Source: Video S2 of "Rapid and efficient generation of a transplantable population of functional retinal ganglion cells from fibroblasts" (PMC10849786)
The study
The authors infect mouse embryonic fibroblasts (MEFs, from C57BL/6 embryos) with lentiviruses carrying transcription factors, singly or in combination, and test whether the cells turn into neurons resembling retinal ganglion cells. The main combination is ASCL1 + BRN3B + PAX6 (ABP).

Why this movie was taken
To follow the behaviour of living cells in culture. According to the caption, these MEFs received ASCL1 alone; the companion movie shows ABP. Cells were induced for 10 days in a Matrigel-coated well of a 12-well plate, then recorded in an incubator with a JuLI Stage recorder. Single greyscale transmitted-light view with no fluorescent marker, so cell types are not labelled. 100 frames; the printed clock runs from 0 to 49 h 30 min of a 50 h recording, about 30 min per frame. Scale bar 125 µm.

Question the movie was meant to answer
How do the shapes, positions and arrangement of the cells change, if at all, over about 50 h?

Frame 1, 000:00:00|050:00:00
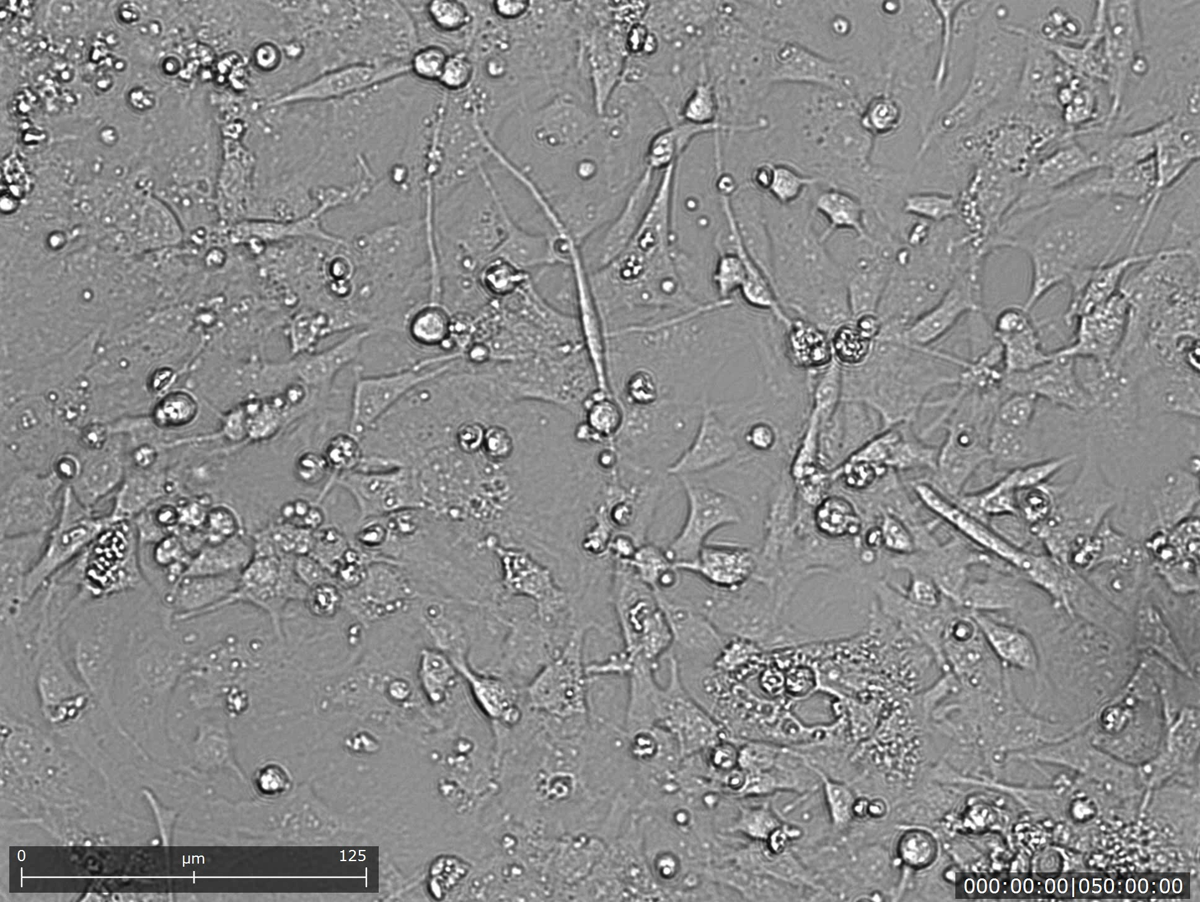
Embryonic fibroblasts normally crawl over matrix by pushing out actin-rich lamellae, gripping through integrin adhesions and pulling up the rear. ASCL1 is a pioneer factor: in other MEF work it opens closed chromatin and, even alone, can start a neuronal programme, though the result is less mature than with partner factors and a competing muscle programme is poorly silenced (PMC6333439). The recording asks whether cells ten days into ASCL1 expression go on changing shape, move into new arrangements or stay put.

At the start the culture is already mixed. Most of the substrate is covered by thin, spread cells with faint edges and concave, tension-bearing borders, as expected of fibroblasts that remain well attached. Over them lie compact, refractile bodies drawn into long, thin processes, some spanning 100 µm or so; these could be early neuron-like cells, but spindle-shaped fibroblasts under tension look similar, and nothing here is labelled. One very broad cell, or merged group, is packed with granules and vacuoles around a clear gap, and similar granule-packed material with clear compartments lies at the lower edge nearby, so the state is not unique; it probably reflects stress, lipid storage or engulfed debris. Many round, bright bodies are scattered singly and in clumps; the small or grainy ones are probably dying cells and fragments, while smooth larger ones could be loosely attached or dividing. One still frame cannot separate these.

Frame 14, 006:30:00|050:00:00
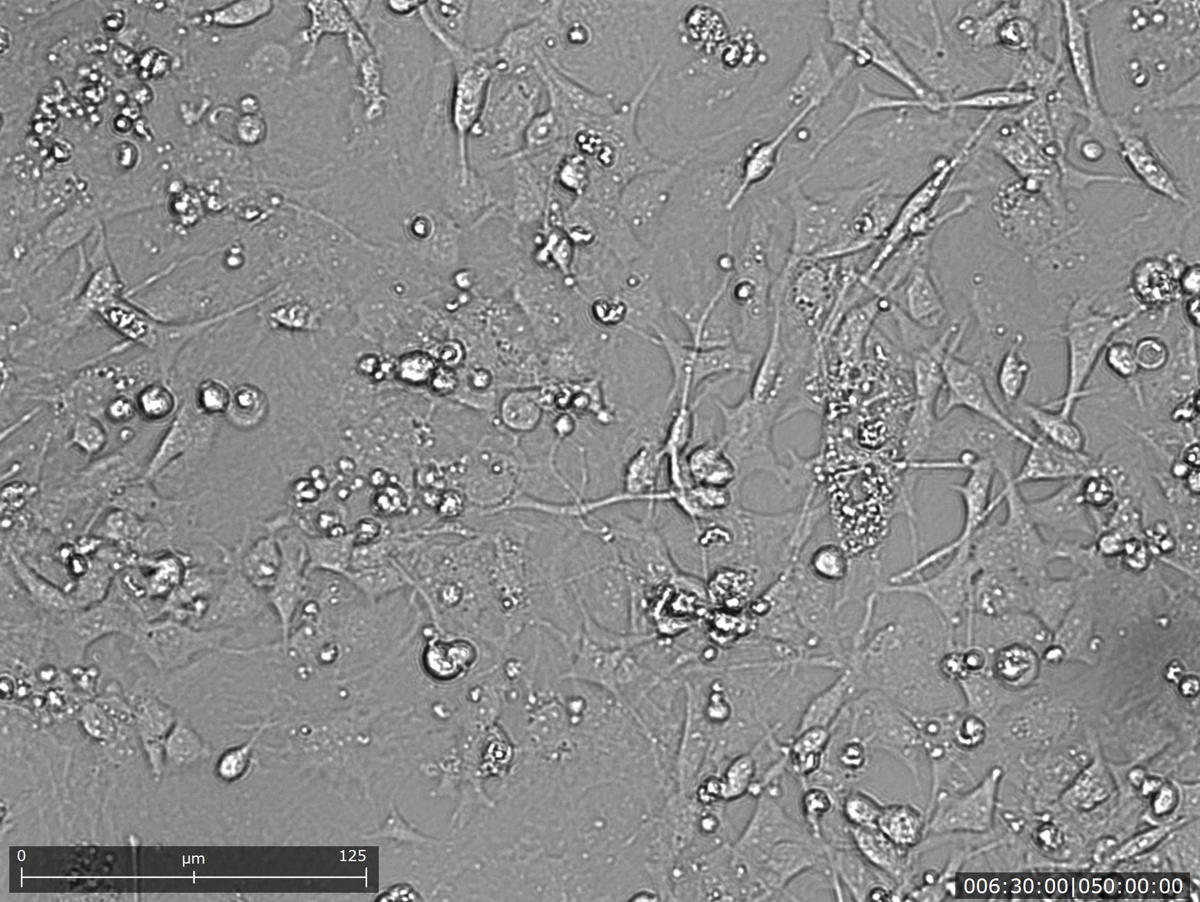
The culture is strongly migratory: cells rearrange by crawling, while a patch of small refractile debris at one edge stays roughly in place, so the field itself has not simply shifted. The vacuole-rich giant cell shows this best. It stretches obliquely into a thin sheet over the first 2–3 h, then gathers itself into an upright, narrower body and travels about 110 µm in the next 3.5 h, probably by releasing old adhesions and contracting with actomyosin. Its granules and its clear round compartments, at least two by 2:30–4:30, move with it, so the "clear gap" noted earlier is better read as vacuoles, inclusions or nuclei, and this cell is alive despite looking stressed.

The long processes are not stable either. The bipolar cells that spanned the centre have shortened or moved, and a branched cell now extends processes there. Such turnover fits migrating spindle cells at least as well as settled neurites. Rounded bodies gather into a clump within 2–3 h and shift together, probably carried by attached cells; their fate remains unresolved.

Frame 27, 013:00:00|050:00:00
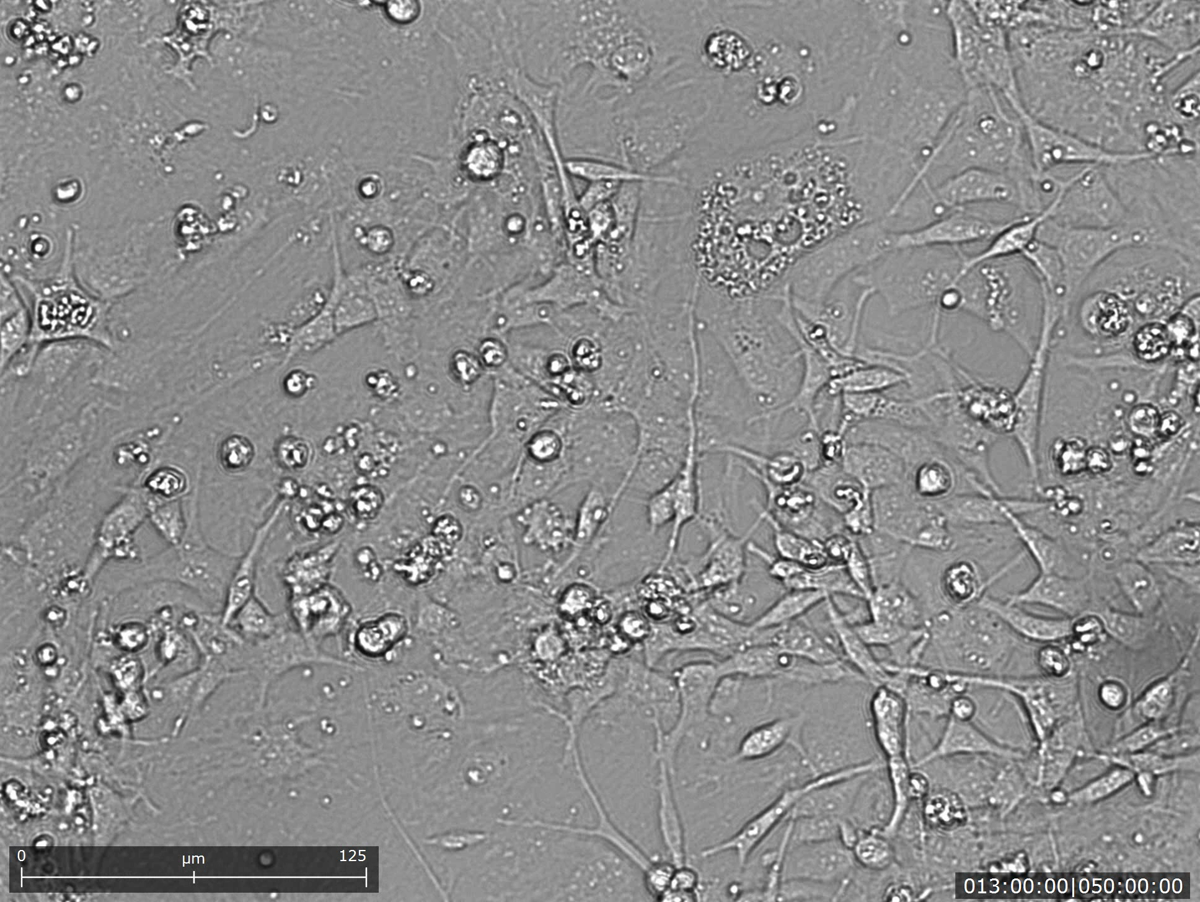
The culture keeps remodelling by crawling rather than settling into a fixed network. The giant granular cell contracts, elongates obliquely by 10 h, shifts mostly by 11 h, then slows and flattens into a broad, rounded sheet, about 80 µm from where it was. This alternation of compact, moving and spread, slow phases probably reflects changing actomyosin contraction and adhesion. Spread out, it shows several clear compartments; these could be vacuoles or nuclei of a multinucleate cell. A smaller granule-laden cell crawls in from one edge and spreads.

Spindle cells crowd into an interlaced patch below the centre, and some extend into the sparse zone beneath. The earlier branched cell has lost its arrangement. A central cell appears to keep one long process for about 3 h, too briefly to call it a neurite. The debris patch has now shifted and thinned, so it is no longer a good fixed reference.

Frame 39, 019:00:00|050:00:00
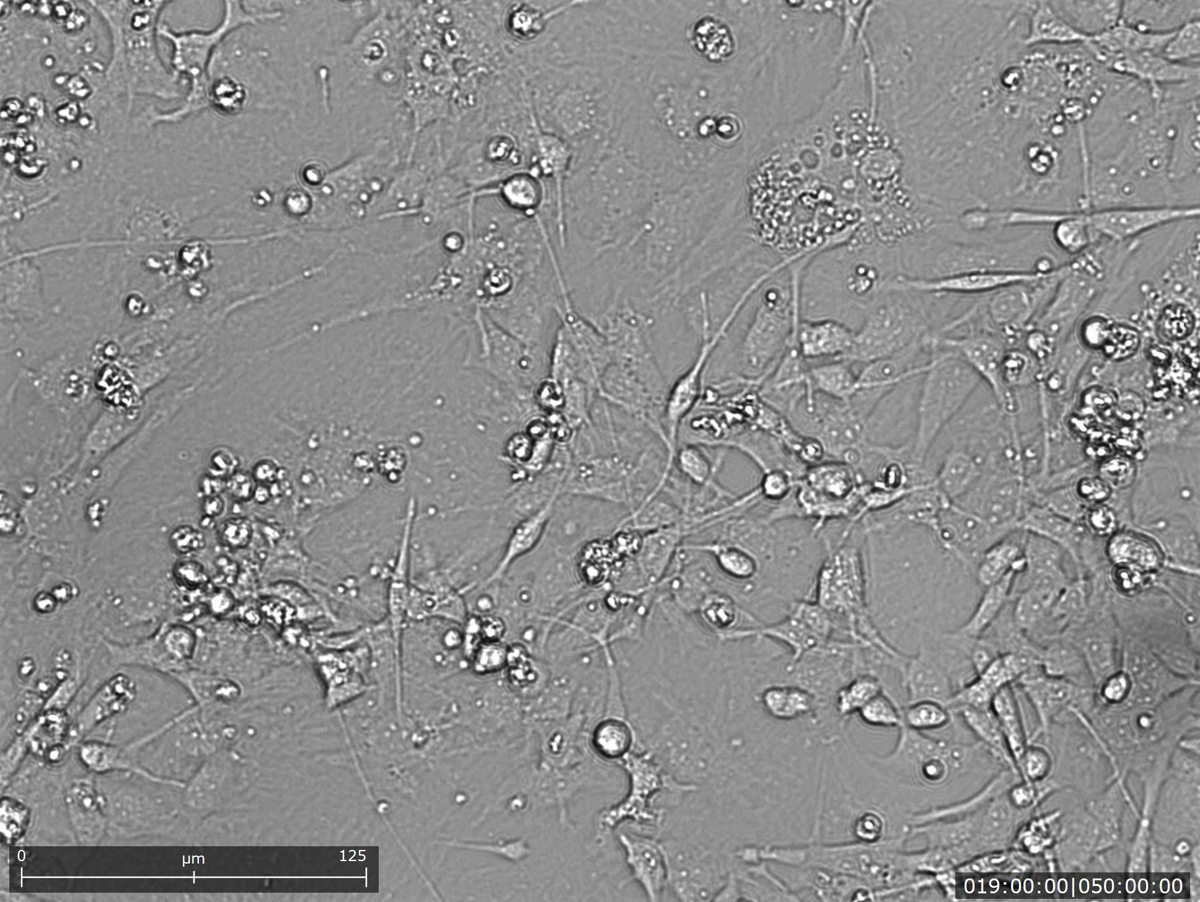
The cells keep crawling and trading neighbours, but one central cell now shows more directed behaviour. It holds the long process noted before, reaching the giant granular cell's margin, while its body advances some 35–40 µm along it, mostly after 15 h, and a thin trailing process appears behind. Adhesion at the tip with actomyosin pulling the body forward would explain this. The process has persisted much longer than the 3 h noted earlier, yet both migrating neurons and bipolar fibroblasts can move this way, so it does not establish neuronal identity.

The giant cell drifts only about 25 µm, its granules collecting on one side and clear compartments on the other, suggesting internal polarisation.

The interlaced spindle patch loosens, opening gaps, and several cells there look short and oval. Rounded bodies tighten into a clump by about 17 h, then partly spread; another is drawn up about 35 µm from 15 h as an attached process shortens. Tension in attached cells probably moves them, though whether they are alive remains unclear.

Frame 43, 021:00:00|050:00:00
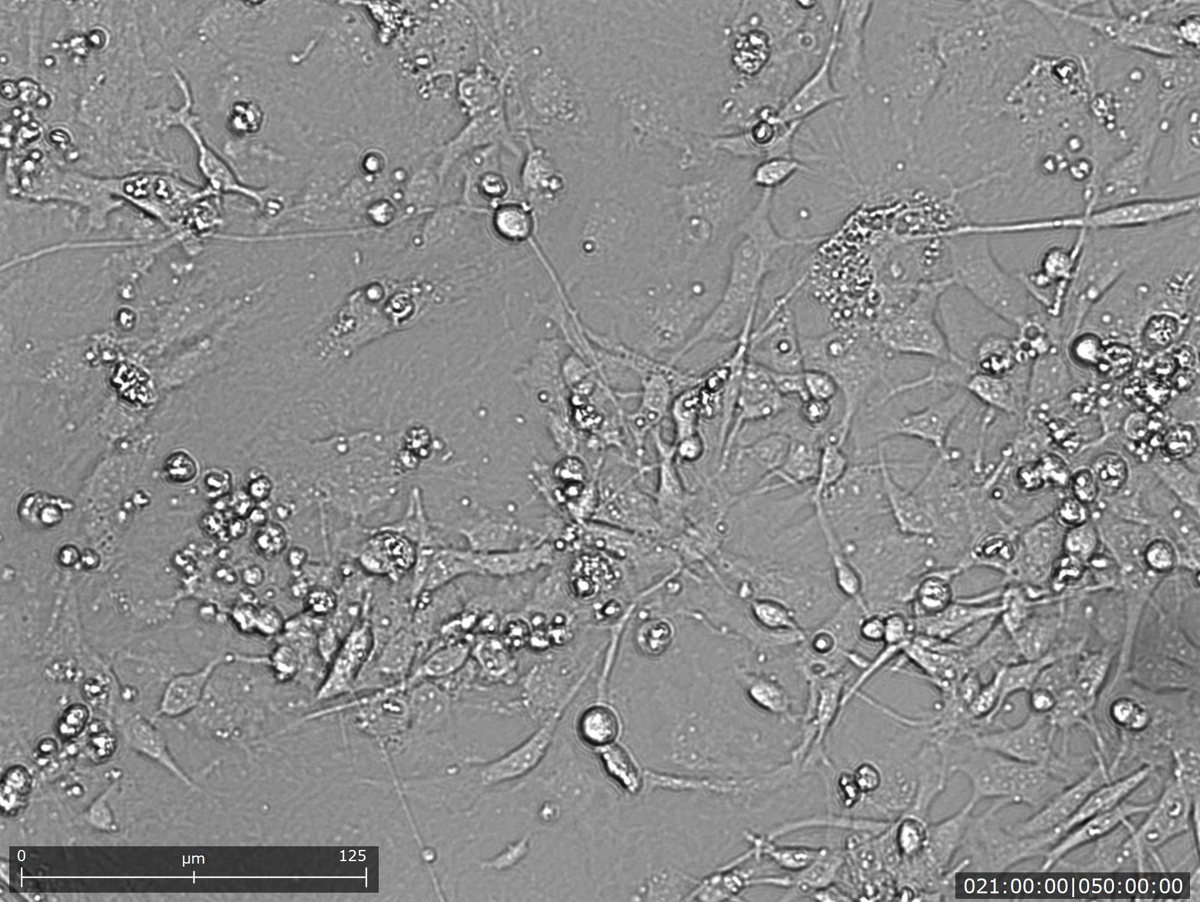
The cells remain highly mobile, and the spindle patch that had loosened draws together again. Below and to the right of the centre, neighbours converge from about 20 h, and by 20:30 their processes cross at a compact knot. Traction through shared contacts probably gathers them, though crawling cells could also simply collide. By 21 h a small bipolar body sits on a thin strand leading to the knot, perhaps sliding along it; sampling every 30 min cannot show its route.

The giant granular cell leaves its slow phase, moving some 30 µm as its granules swing from one side into an oblique crescent around pale cytoplasm. One clear compartment there holds a single bright dot, as a nucleus with its nucleolus would, so the cell reorganises its contents without simply balling up. The move brings it to the tip of a nearby spindle cell's process.

The directed central cell can no longer be followed with confidence, and its earlier arrangement is gone, weakening any reading of a stable neurite. Some strands do last, including the one from a large rounded cell to the central group. One upright spindle, stable until 20:30, is gone from its place by 21 h, probably after retracting or spreading.

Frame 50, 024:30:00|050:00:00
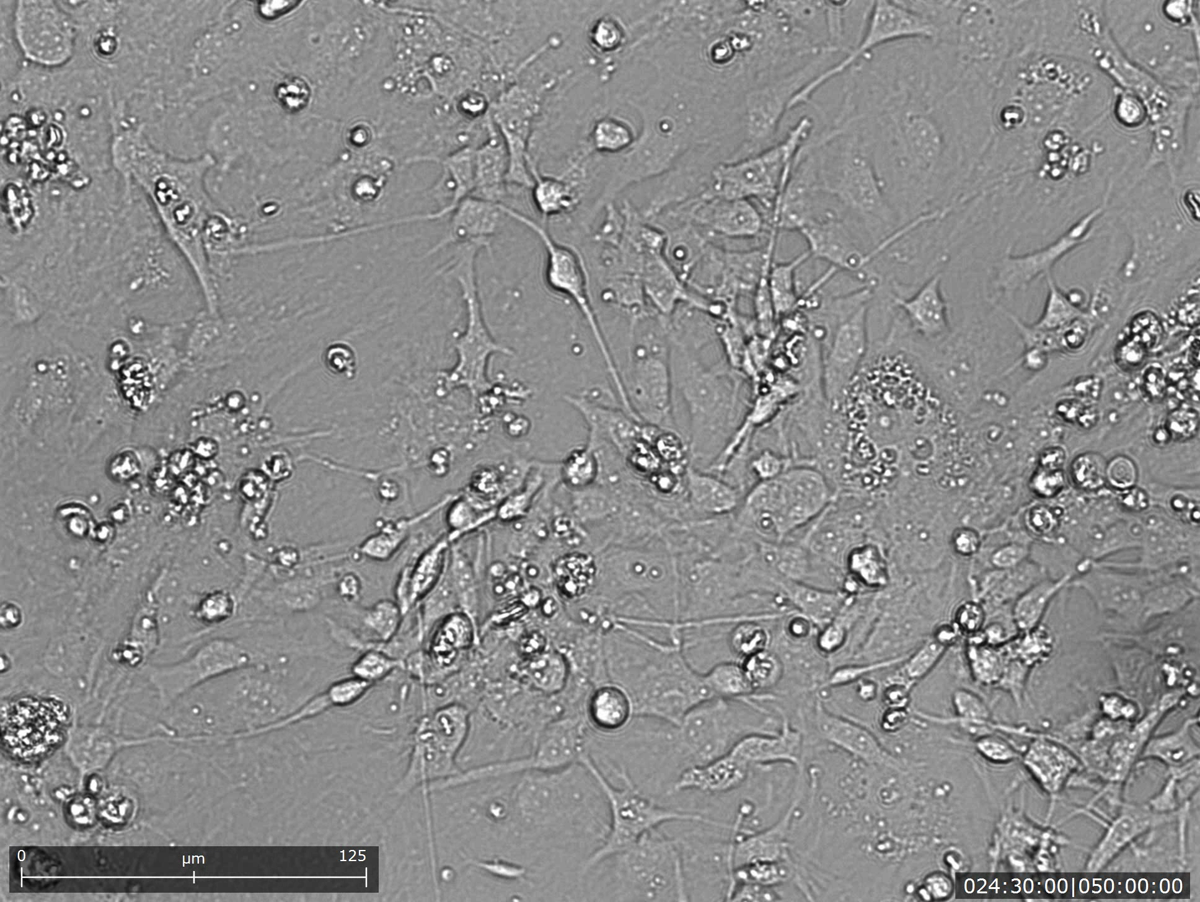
The cells keep crawling, and some of the persistent strands now turn out to serve as tracks. The large rounded cell tethered to the central group becomes a tapered bipolar cell and advances about 25 µm along its strand, mostly by 23 h, with a thin process behind. Adhesion at the front with actomyosin pulling the body forward would explain this. The cell is evidently alive, but both migrating neurons and fibroblasts can move this way.

The giant granular cell travels steadily about 60 µm and flattens again, its granules ringing several clear compartments, the dotted one among them. The straight spindle that met its margin loses contact as the giant leaves, and is gone from its place by 23:30.

Left of centre, spindle cells pack into a compact bundle around 23–24 h, then draw out into an oblique chain by 24:30. Others line up in a column above the centre. Such brief grouping suggests shifting adhesion and traction rather than a maturing network.

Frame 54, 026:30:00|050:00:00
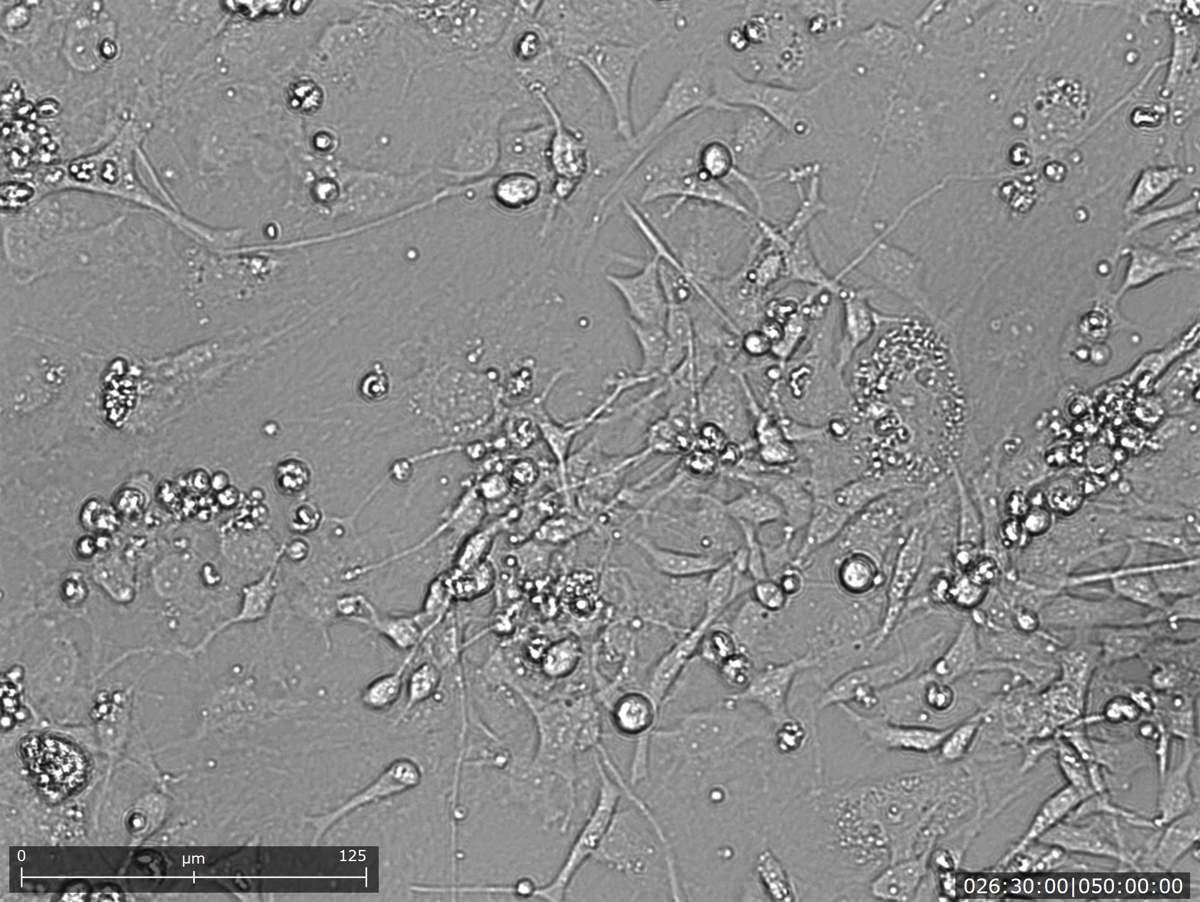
The cells keep rebuilding their contacts by contraction and crawling. The tapered bipolar cell that had advanced along its strand now reverses: it loses its long front process within the first hour, draws back about 35 µm, mostly by 26 h, and shortens to an oval. Losing front adhesion while actomyosin contracts would explain this, so travel along the strand was reversible. The long thin process leading to this area from a cell at the left persists.

Near the right edge, loosely clustered rounded bodies become an oblique cord by 25:30, parallel to elongated cells beneath. Attached cells aligning under tension probably carry them; their order says nothing about whether they are alive.

Left of centre, a branched cell appears to crawl about 45 µm into the spindle chain, while the chain's far end loses its long process and ends in teardrop-shaped cells. The giant granular cell pauses again, narrowing into an upright oval with its granules still peripheral.

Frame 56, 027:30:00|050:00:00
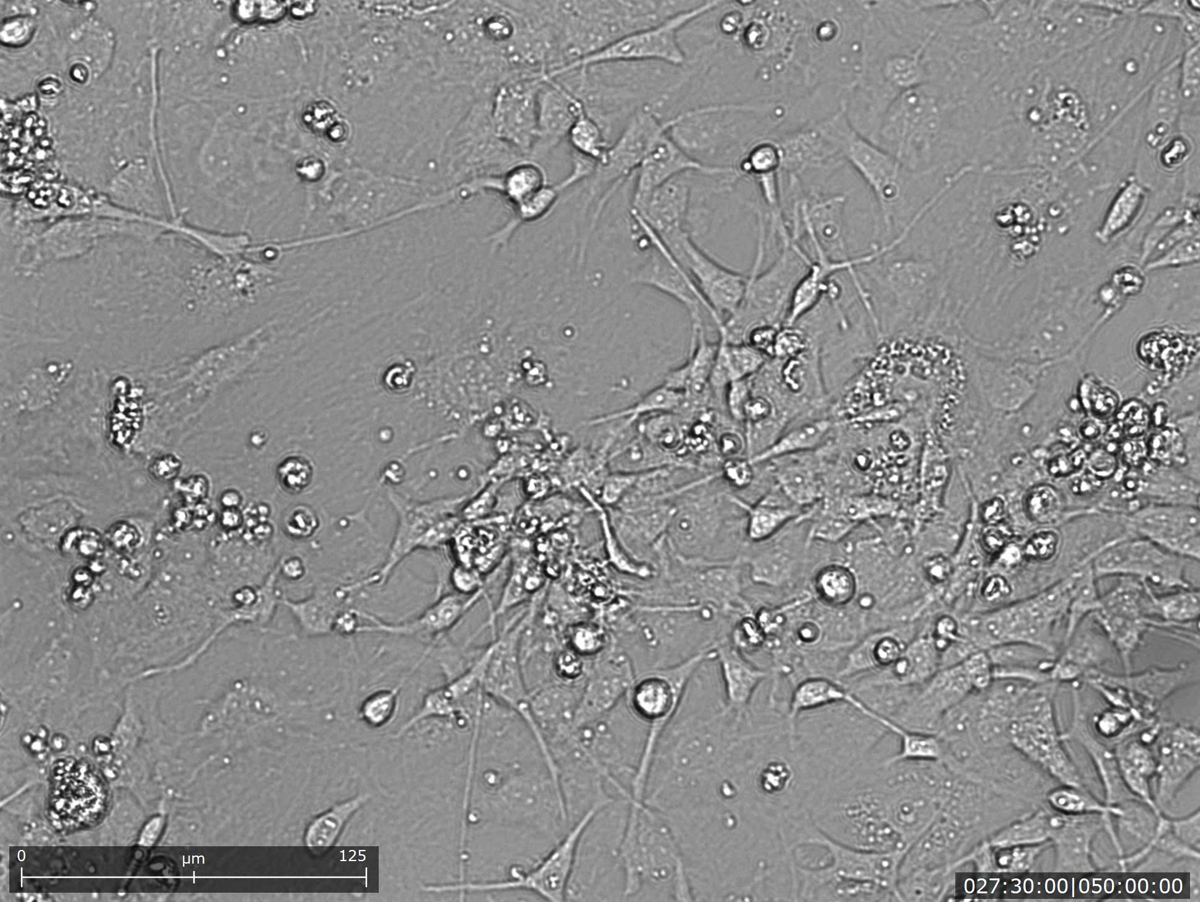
The cells' pull on one another can collapse within one sampling step. Near the right edge, the oblique cord of rounded bodies tightens until 27 h, in line with a stretched cell at its upper end. By 27:30 that cell's extended form is gone, and the bodies have separated into loose clusters, with a large granular clump beyond them. Loss of an adhesion and recoil would explain this and supports tension as what aligned the bodies, though the clump's origin is unclear.

The spindle chain left of centre also breaks up, mostly after 27 h, leaving one teardrop cell as an isolated oval while neighbours extend long processes. The retracted oval cell above has rounded up, which could mean detachment or preparation for division. At the left, a branched cell extends a process by roughly 30 µm, mainly before 27 h, then straightens it.

The giant cell barely shifts, but its granules separate into an upper arc and a lower group as spindle cells overlap it.

